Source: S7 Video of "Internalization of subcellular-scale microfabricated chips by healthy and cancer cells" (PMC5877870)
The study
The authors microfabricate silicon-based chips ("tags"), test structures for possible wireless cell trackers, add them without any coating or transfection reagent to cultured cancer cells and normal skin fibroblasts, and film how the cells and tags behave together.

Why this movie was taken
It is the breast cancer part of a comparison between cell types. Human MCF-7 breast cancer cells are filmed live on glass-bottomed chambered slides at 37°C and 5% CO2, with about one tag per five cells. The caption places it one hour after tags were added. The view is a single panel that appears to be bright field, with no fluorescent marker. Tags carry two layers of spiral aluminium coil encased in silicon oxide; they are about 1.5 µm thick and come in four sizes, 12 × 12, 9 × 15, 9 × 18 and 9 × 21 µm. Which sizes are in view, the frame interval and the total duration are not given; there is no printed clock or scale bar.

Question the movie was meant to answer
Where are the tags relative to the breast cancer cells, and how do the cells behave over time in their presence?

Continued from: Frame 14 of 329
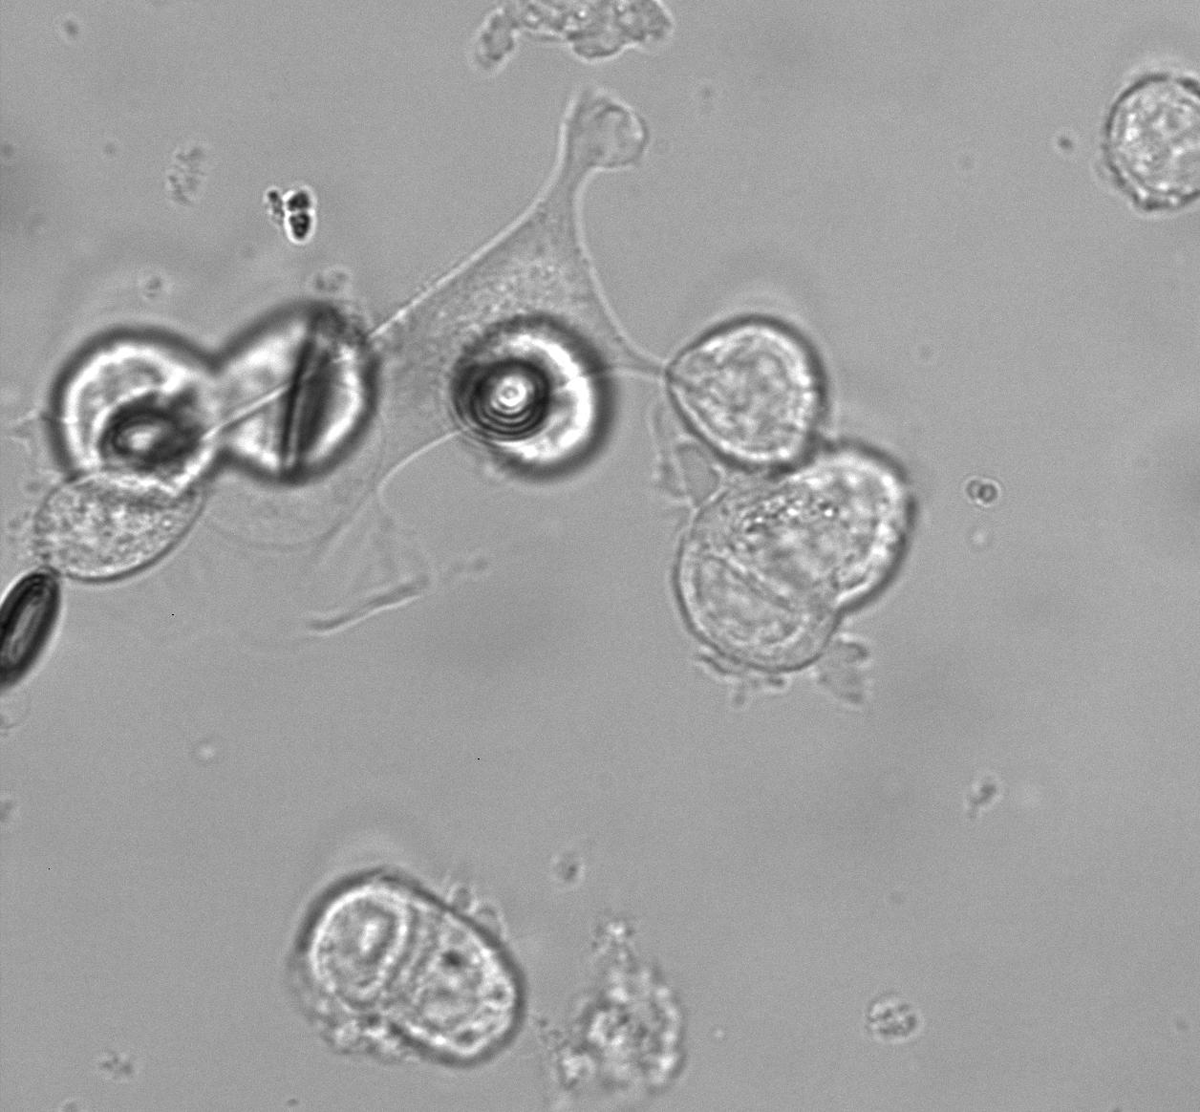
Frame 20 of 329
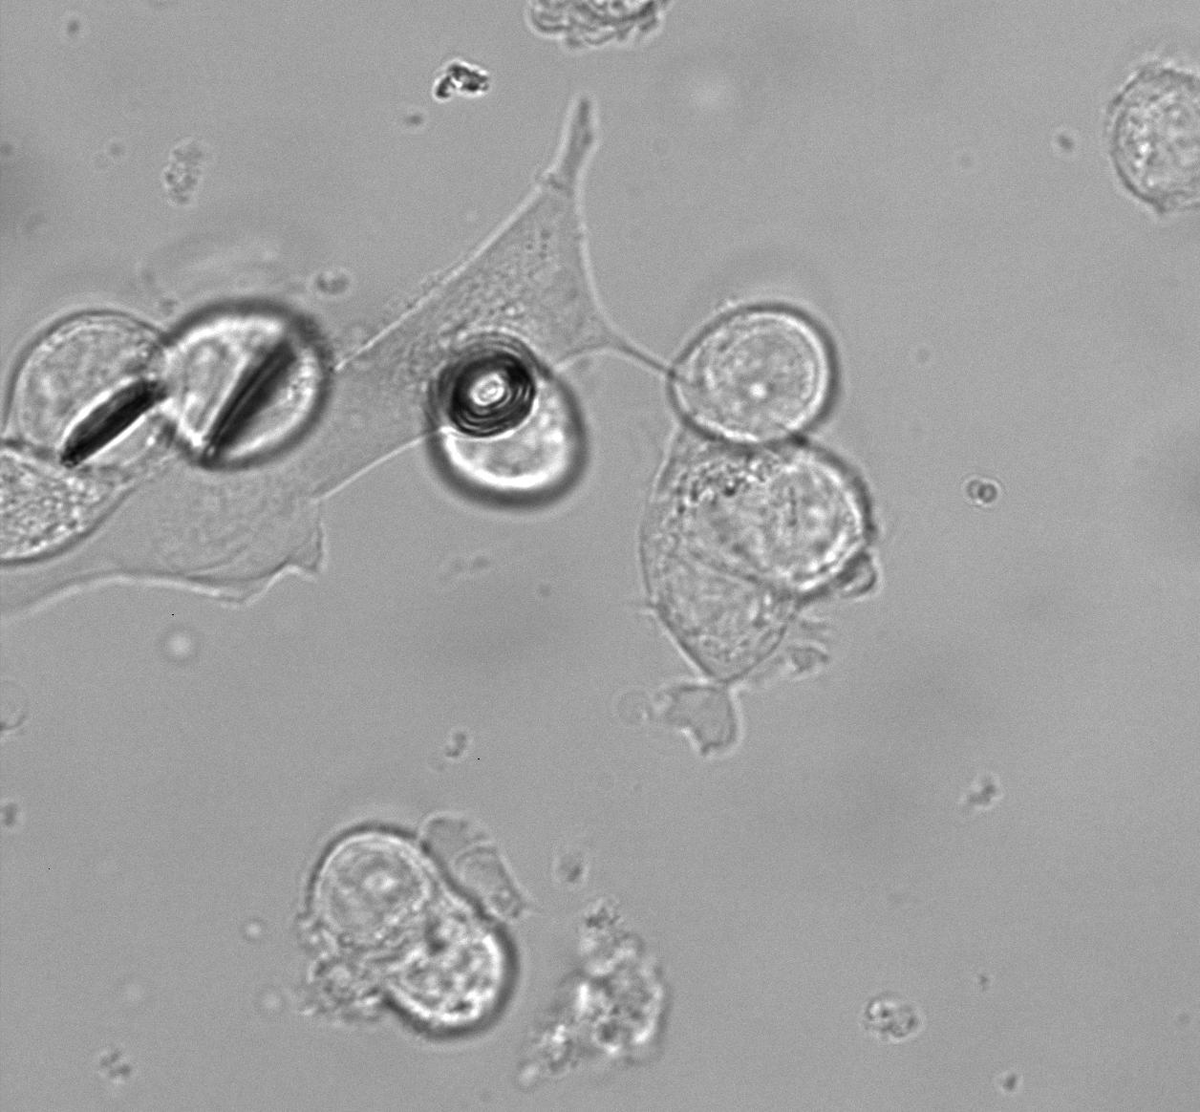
The polarised cell now clearly underlies the tag-carrying chain. A large, smooth-rimmed disc inside its thin sheet is probably its flattened nucleus, shifting with the group, so the refractile bulge is more likely a separate rounded cell on top. The bulge's dark ring comes into focus as a face-on spiral coil, so this cell carries a fourth tag, seated toward one side of it. The sheet's thick rim folds back first. A scalloped, ruffling front then appears farther out, and finally the sheet draws in and its edges straighten, consistent with actomyosin contraction. The upper knob tapers to a spike, like a retracting tail.

The first tag leaves view with its cell. The second turns edge-on and comes into focus with its cell, and the third tilts further; both follow their cells' movement, without proving uptake.

The single cell rounds while its strand holds. The three overlapping cells beside it absorb a broad protrusion that ran under it, and one member spreads into a pinched, fan-ended protrusion. The lower pair swings upright, then back, regaining a cleft and a ruffle, so its compaction was reversible.

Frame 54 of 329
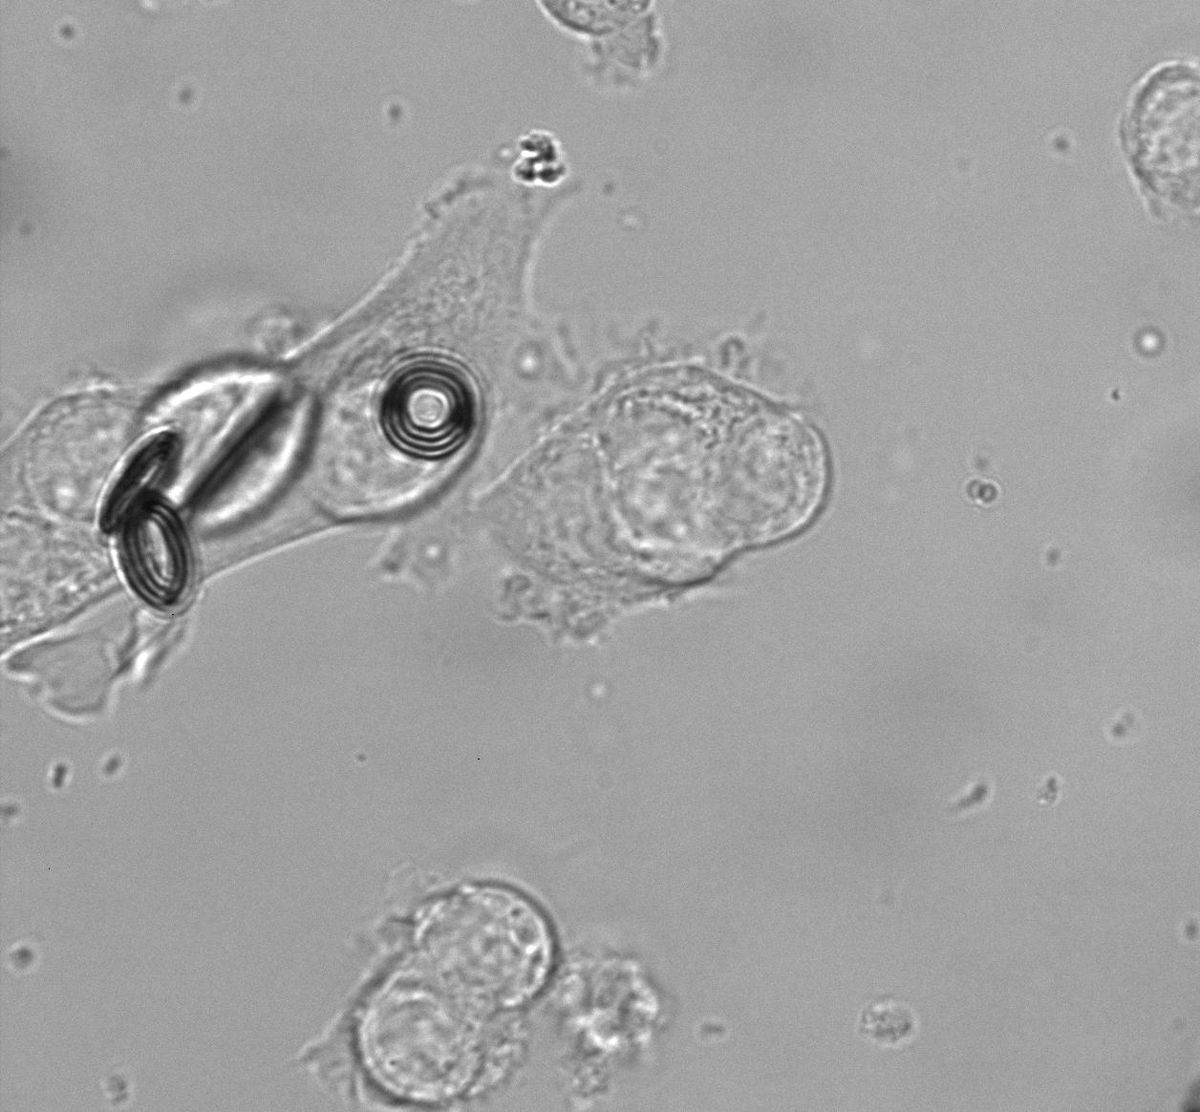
The tag-bearing cells draw together and then partly reverse. The chain first continues outward, then moves back while the fourth tag's cell closes in behind it, probably through cell-cell adhesion and actomyosin tension as the polarised cell's broad lower sheet shrinks. The polarised cell's upper spike becomes a ruffled fan.

The fourth tag's cell flattens and loses much of its halo, bringing its border around the chip, though the chip's depth is still unknown. A tag re-enters view, probably the first one returning, lying across a small rounded cell lobe that then flattens. It ends up projecting past the cell edge, which favours surface attachment, and meets the second tag, which crosses cell borders. The third stays within its cell and turns with it.

The single cell loses its strand, spreads and merges with the three cells beside it into a flatter, four-cell island. The island touches the polarised cell in the first half of the interval, then draws away and leaves a gap, so this first contact does not mature into a lasting junction. Its outline then rotates and points a tapered edge back at the tagged group. The lower pair keeps turning without separating.

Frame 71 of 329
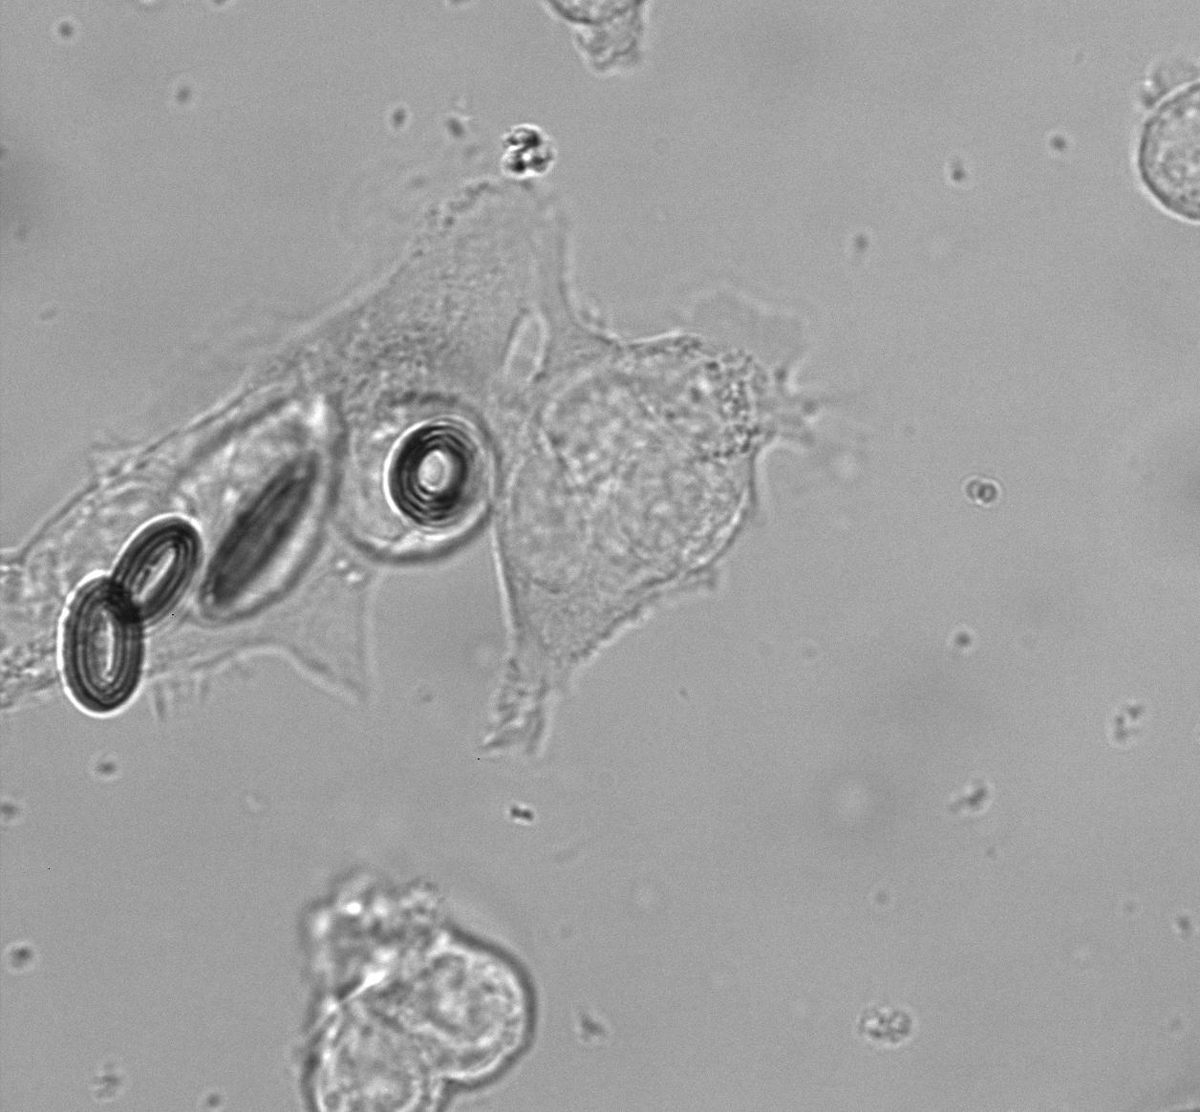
The four-cell island closes the gap and joins the tagged group. Its facing edge reaches the fourth tag's cell about midway, then lengthens and straightens along it, leaving a small lens-shaped opening farther up. Cadherin junctions probably extend this contact, while the island flattens and spreads a thin lamella at its far, free side.

Beneath the tags, a ruffling front, probably the polarised cell's, unfolds and then thins into a sheet with inward-curved edges, as expected when contraction pulls between adhesions.

The fourth tag's cell first rounds around its chip, which then tilts but stays within the cell outline. The third tag's cell loses much of its halo and remains closely shaped around its chip; both patterns fit uptake without proving it. The first and second tags pivot, keep a small overlap and move outward together, the first still projecting past the cell edge.

The lower pair makes roughly a half-turn, carrying a blebby body around with it, so that body is probably attached.

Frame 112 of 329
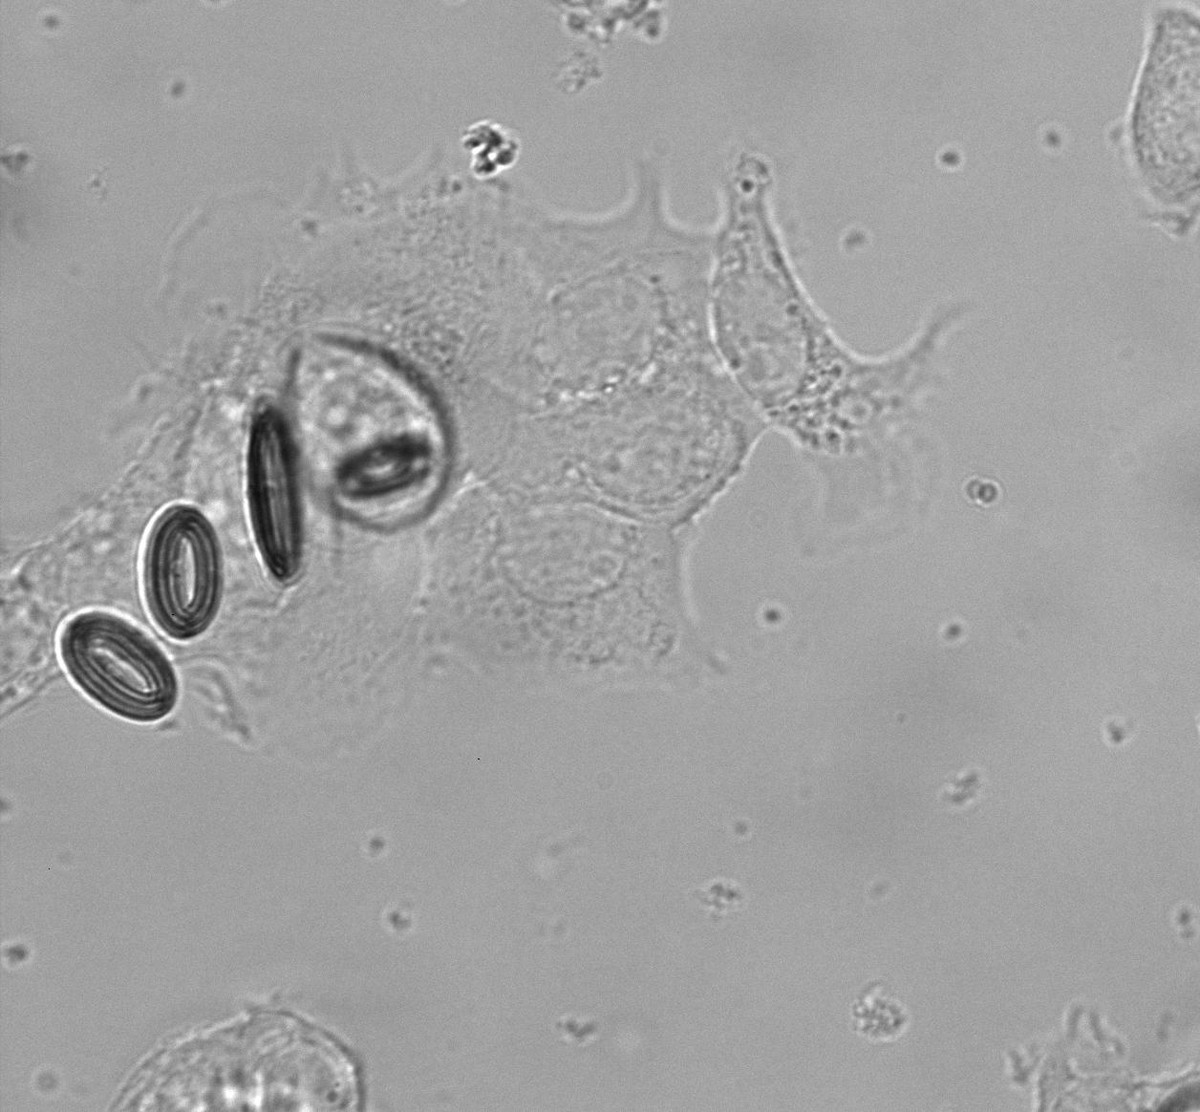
The joined group is spreading into a flat, continuous sheet. The lens-shaped opening closes early, then thin lamellae fill the gap below the tagged cells while the island's long lower process is drawn in. Cadherin contacts and Rac-driven actin probably extend this sheet together. As the cells flatten, the nuclei of the former island spread apart and can be counted singly. Its outermost, granular cell then narrows and sharpens its borders, keeping one contact while sending out two processes, as a contracting cell would.

The third tag's cell loses its refractile outline and flattens around the chip, which turns upright. The fourth tag's cell stays domed; its chip swings from face-on to edge-on, then partly back, always within the cell outline. This fits an internal chip moved by the cytoskeleton, but surface attachment remains possible. The first two tags lose their overlap yet stay side by side on the sheet, so four tags do not visibly prevent spreading. The greatest lengths of the fourth, the first two and the third chip are in the ratio 1 : 1.3 : 1.8, which fits one 12 × 12, two 9 × 15 and one 9 × 21 µm tag.

The lower pair spreads a brief protrusion and moves partly out of view.

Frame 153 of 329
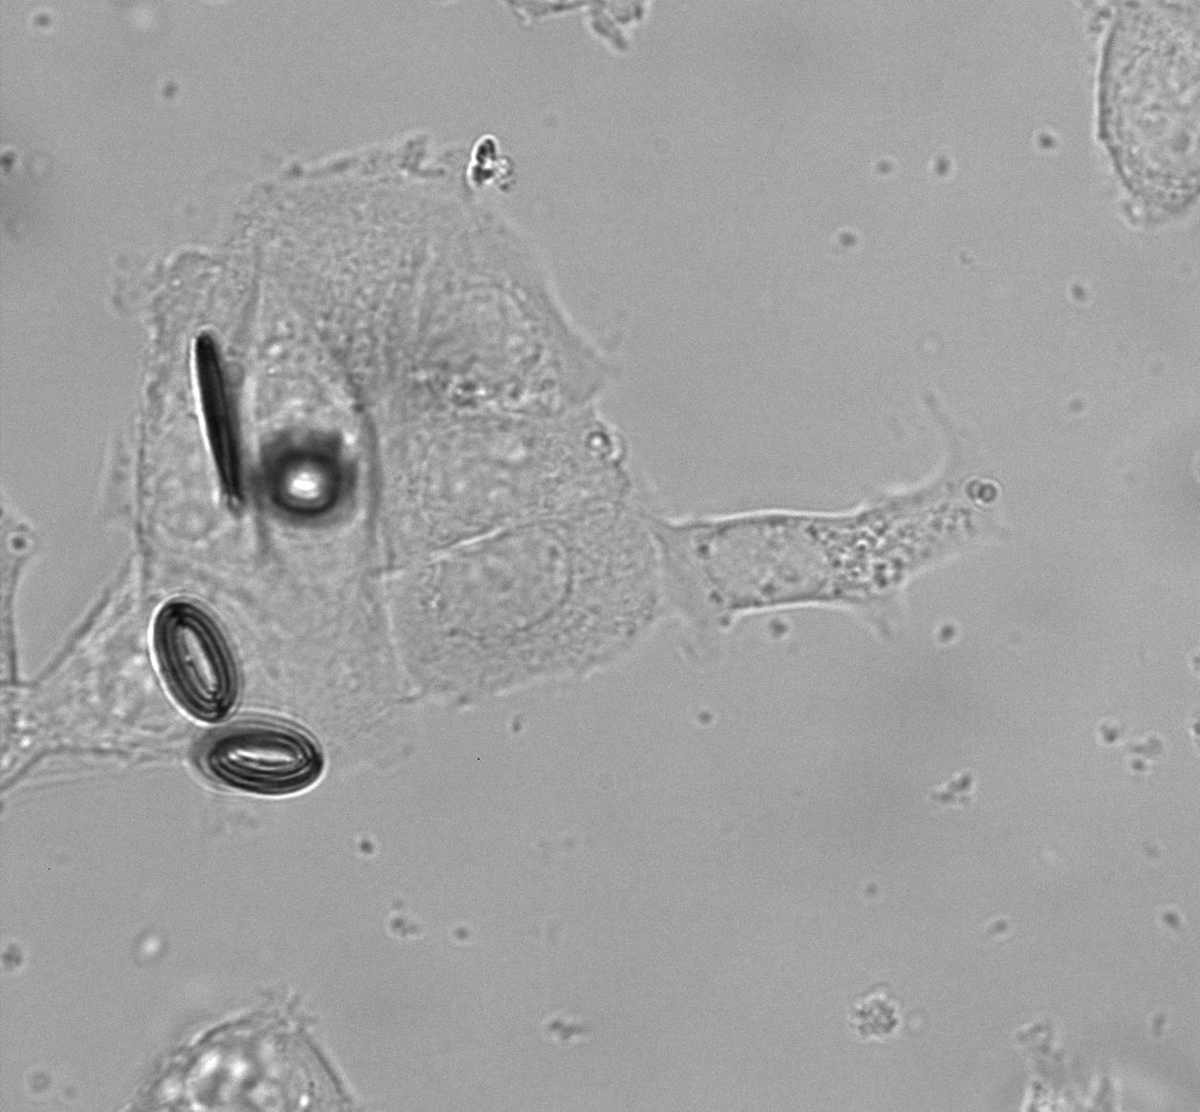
The joined cells are tightening into a compact epithelial sheet. Their borders become sharper and straighter, especially beside the fourth tag's cell and around the lowest nucleus, while the free margin draws into smooth curves. Cadherin junctions under actomyosin tension probably do this. The granular outer cell loses its upper process early, swings around the sheet on a narrow neck, then elongates away from it. Its contact broadens again by the end, so adhesion outlasts its migration.

The fourth tag's cell loses its dark domed border and flattens between its neighbours. Its chip widens from an oblique oval to a nearly round ring with a bright centre, so it turns back toward face-on while leaving the focal plane. The third chip does the opposite and thins to an edge-on profile beside a visible nucleus, in a flat cell. Both stay with their cells, which fits uptake without proving it.

The first tag pivots and separates from the second as a thin lamella beneath it folds back, then returns to its side. This mobility at the sheet's edge still favours a flexible surface attachment.

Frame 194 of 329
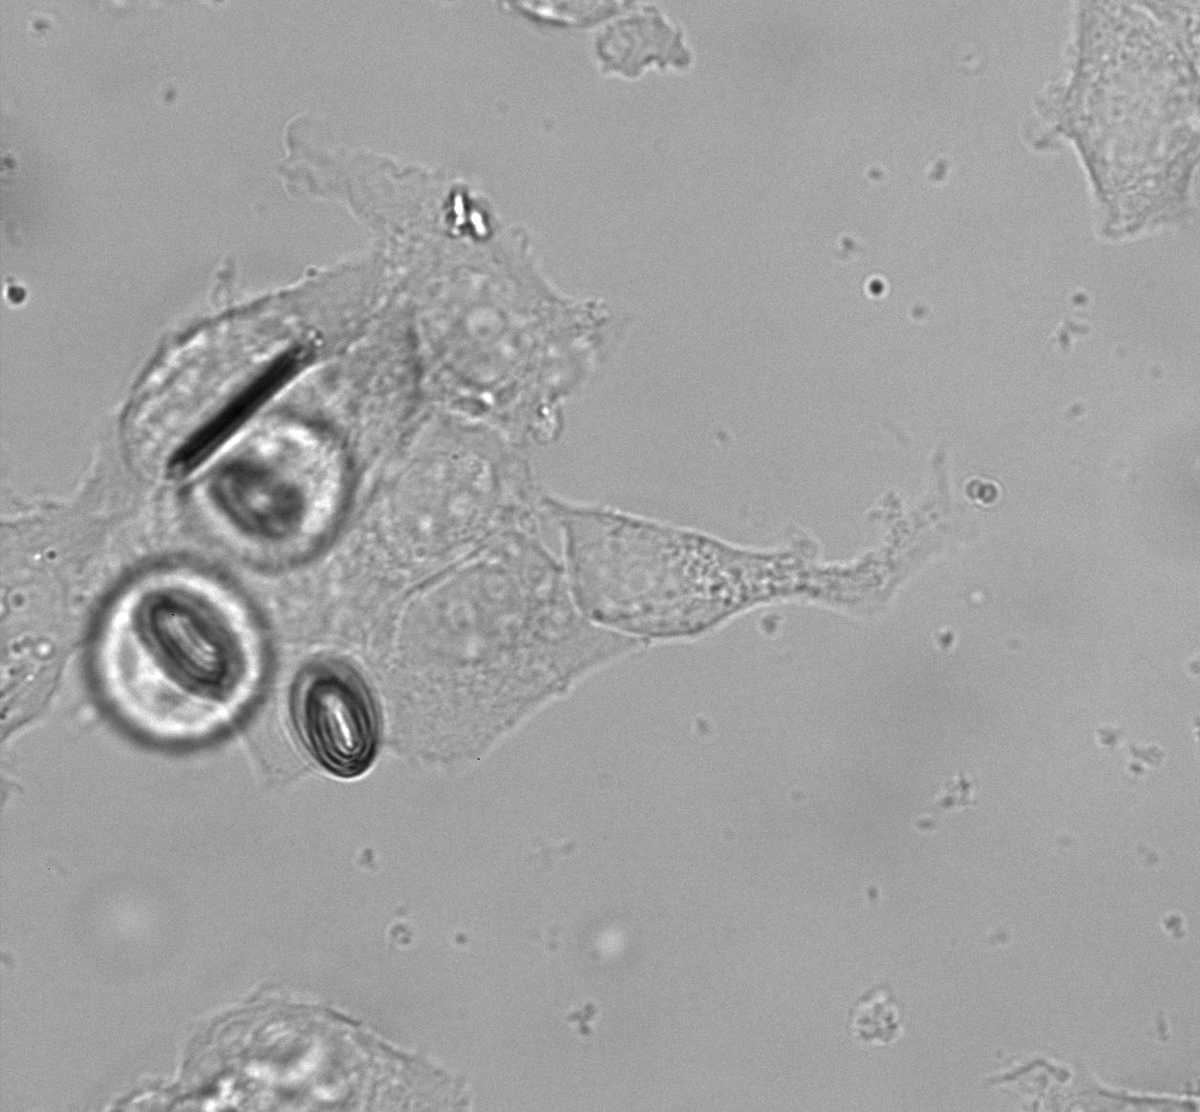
The cell beneath the second tag leaves the flat sheet and becomes a sphere, probably by mitotic rounding. It pulls in its long, pointed edge midway, then rounds quickly and gains a thick halo. In other cells, cortical actomyosin and osmotic pressure drive such rounding. No division or blebbing is visible; simple detachment remains possible. The tag stays wholly within the outline and blurs slightly as the cell rises, which fits uptake, though it could lie on top.

The fourth tag's cell domes again beside it, and its chip tips from nearly face-on to an oblique face. The third chip swings together with its cell and that neighbour, lying along their shared border. The first tag separates from the second and pivots on the sheet's thin margin, so it did not follow the rounding cell.

Elsewhere, the granular cell reverses its outward stretch: its body draws in, broadening its junction and leaving a tapered tail. The upper margin narrows into a ragged tongue, so the sheet's compaction is not stable.

